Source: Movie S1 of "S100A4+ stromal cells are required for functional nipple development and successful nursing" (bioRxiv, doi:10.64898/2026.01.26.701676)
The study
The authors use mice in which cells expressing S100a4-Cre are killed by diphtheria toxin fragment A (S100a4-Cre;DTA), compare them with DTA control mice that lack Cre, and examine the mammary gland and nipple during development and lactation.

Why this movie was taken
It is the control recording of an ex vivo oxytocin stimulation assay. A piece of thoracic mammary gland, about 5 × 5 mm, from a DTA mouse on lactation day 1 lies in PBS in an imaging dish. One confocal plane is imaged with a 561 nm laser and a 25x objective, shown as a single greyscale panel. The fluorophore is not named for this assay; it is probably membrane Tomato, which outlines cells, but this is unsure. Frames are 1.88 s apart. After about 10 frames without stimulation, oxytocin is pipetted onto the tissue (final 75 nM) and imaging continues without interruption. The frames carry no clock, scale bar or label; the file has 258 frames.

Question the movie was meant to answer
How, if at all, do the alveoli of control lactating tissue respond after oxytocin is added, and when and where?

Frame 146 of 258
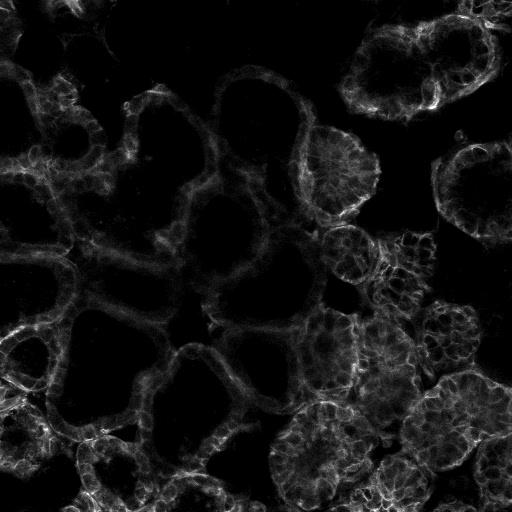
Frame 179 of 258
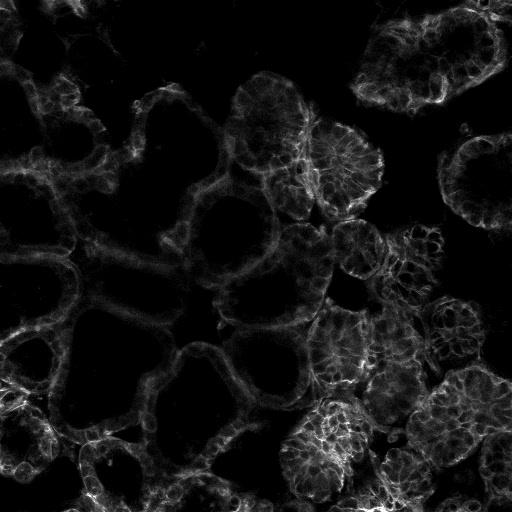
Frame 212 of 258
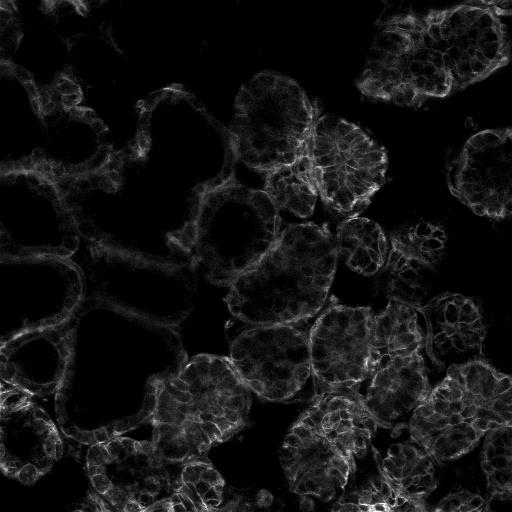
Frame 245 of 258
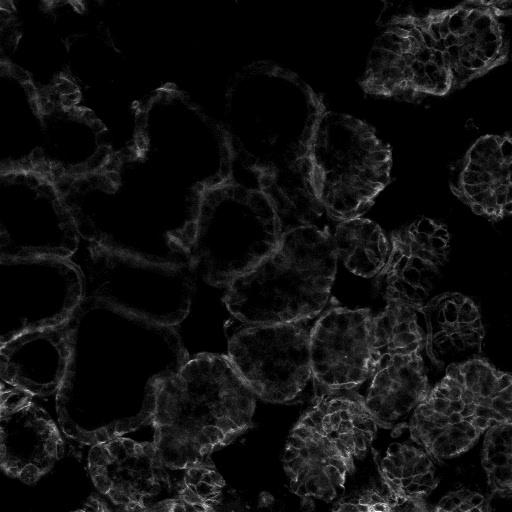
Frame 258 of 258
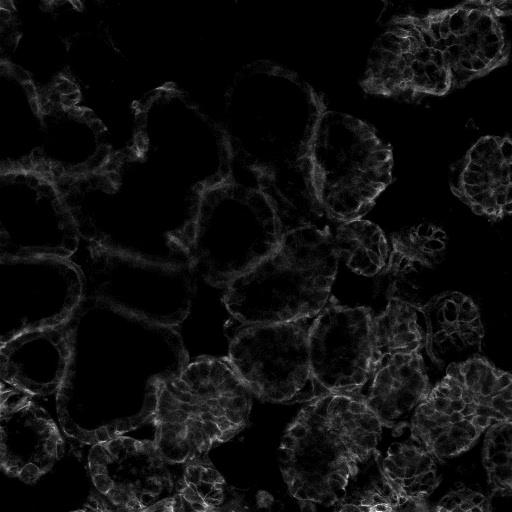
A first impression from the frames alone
Two neighbouring alveoli contract and reopen as one oscillator while an adjacent sac keeps another rhythm. The rectangular and large round sacs are both open at frame 140, closed at 146, reopened at 162-169, closed at 177-184, open at 221-228 and closed at 235. The notes place closures near frames 143, 173, 194 and 228, at irregular intervals of about 40-65 s. The bell-shaped sac is recruited later and cycles out of step with them. A hormone that simply reached both sacs together should synchronise only the first closure, so repeated locking suggests coupling. Candidates are myoepithelial calcium exchange through gap junctions, a shared ductule or mechanical pull. Four cycles in one pair is a small sample.

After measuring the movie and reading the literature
Two neighbouring milk sacs squeeze shut together
After oxytocin, two touching milk sacs squeezed shut together in 4 of 4 closures, within about 1.3 seconds each time although the gaps between closures were uneven, while two other sacs touching one of them did not follow; what links the pair was not tested.

The cause of this finding could not be tested: the movie is one optical plane, without a calcium signal, a block of cell coupling, or the ducts. Figure S3, the only figure of the experiment, could not be opened.

What is seen is solid but small. Alveoli are milk sacs wrapped in contractile myoepithelial cells. A rectangular and a round sac that touch closed together in 4 of 4 closures, near frames 145, 173-174, 194-195 and 229, within 0.7 frame (1.3 s), although the intervals ran from 40 to 65 s. The third closure is weak. Their rates of change correlate at 0.94; two other sacs touching the rectangular one reach only 0.04 and 0.13 and stay nearly flat at the four events, which excludes a whole-field focus shift. The round sac visibly narrows in plane; the rectangular one mainly loses its lumen, so a local focal movement of the pair is unlikely but not excluded. Matching three later intervals by chance has p=0.0003, or 0.015 after allowing for a search over all pairs.

Some measurements cut against a clean story. The bell-shaped sac coincides with the pair in 2 of its 4 closures, so it does not simply keep another rhythm. Several other sacs change at one event each, and two correlate with the pair at about 0.4-0.5. Other possible groups have only two or three shared events, and one may be a single sac. In Movie S2, patches in one lobule share 15, 11 and 11 of 16 upstrokes, but they were chosen after viewing and may be one sac or move passively. I therefore claim one locked pair, not a gland built from units.

Also, the file's first eight frames are the end of the recording, not a baseline.

A local link is the best reading. Hormone arrival alone would set the first closure but not later ones. Coupling through myoepithelial gap junctions is plausible, with a precedent in sweat glands (PMC10657463). The strongest rival is that both profiles are lobes of one sac, or share a ductule below the plane. Mechanical pull is less likely because a shared wall does not predict locking.

The source text reports only that alveoli contract. The nearest opened paper shows periodic oxytocin contractions in mammary organoids (PMC7098375); the timing between two neighbouring alveoli is what is left as new, and unread mammary imaging work may already contain it. Volume imaging with a calcium reporter and gap-junction block would decide.

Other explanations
1. Two lobes of one branched sac, or a shared ductule outside the plane, about 25-30%. For: walls meet, lag under one frame, leader alternates. Against: each has a complete outline in this plane. It would make the locking trivial; not testable in one plane.
2. Mechanical trigger, about 10-15%. For: P starts about 1 frame before R/C at two events. Against: D shares R's wall and does not follow; milk pushed from one would inflate the other, yet both collapse.
3. Hormone arrival or local hormone swings, about 5%. It can set the first closure; matching later intervals are then not expected (p=0.0003).
4. Joint movement of just R and C through the focal plane, about 5%. Whole-field focus change is excluded by flat D and E, local movement is not; C's in-plane narrowing argues against it.
5. Coincidence found by searching, about 5%: family-wide p=0.015 from a crude null.

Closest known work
Nearest opened: PMC7098375. Oxytocin makes mammary organoids contract periodically, about once per 10 s, compared there with alveolar warping in tissue (Stewart et al. 2019). Same: repeated oxytocin-driven contraction. Differs: passages read do not time neighbouring sacs against each other.
PMC10657463 (opened): sweat-gland myoepithelium contracts segmentally, gap-junction blockers stop it, and the authors suggest the same for mammary gland. Differs: organ and stimulus, no paired sacs.
PMC5011527 (opened): review; Cx43 in myoepithelial cells, impaired milk ejection when replaced. No sac timing in passages read.
PMC7729293 (opened): mouse mutant with failed milk ejection; no live contraction in passages read.
Left as new: one pair of alveoli locked over 4 uneven closures while 2 touching sacs are not. Recalled, unread: the 2020 PNAS paper on basal cell dynamics, Mroue et al. 2015 and Stewart et al. 2019; any may already show this.

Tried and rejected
Whole-field focus change or drift: rejected by flat D and E. Repeated or spliced frames within frames 143-258: none; the splice is at frames 8/9. Travelling wave with a fixed leader: none seen at 1.88 s sampling. Wall contact as sufficient cause: rejected by D and E. A tissue made wholly of locked groups: not established; excess coincidences over all pairs are modest (28 against 19 expected, p=0.03; 5 pairs with at least 2, p=0.015), and median grid correlation falls to near zero by about 150-200 px, part of the short-range value being smoothing and within-sac signal. Movie S2 patches m and a run in antiphase (r=-0.79), probably passive displacement, so patch intensity there is not proof of active contraction.

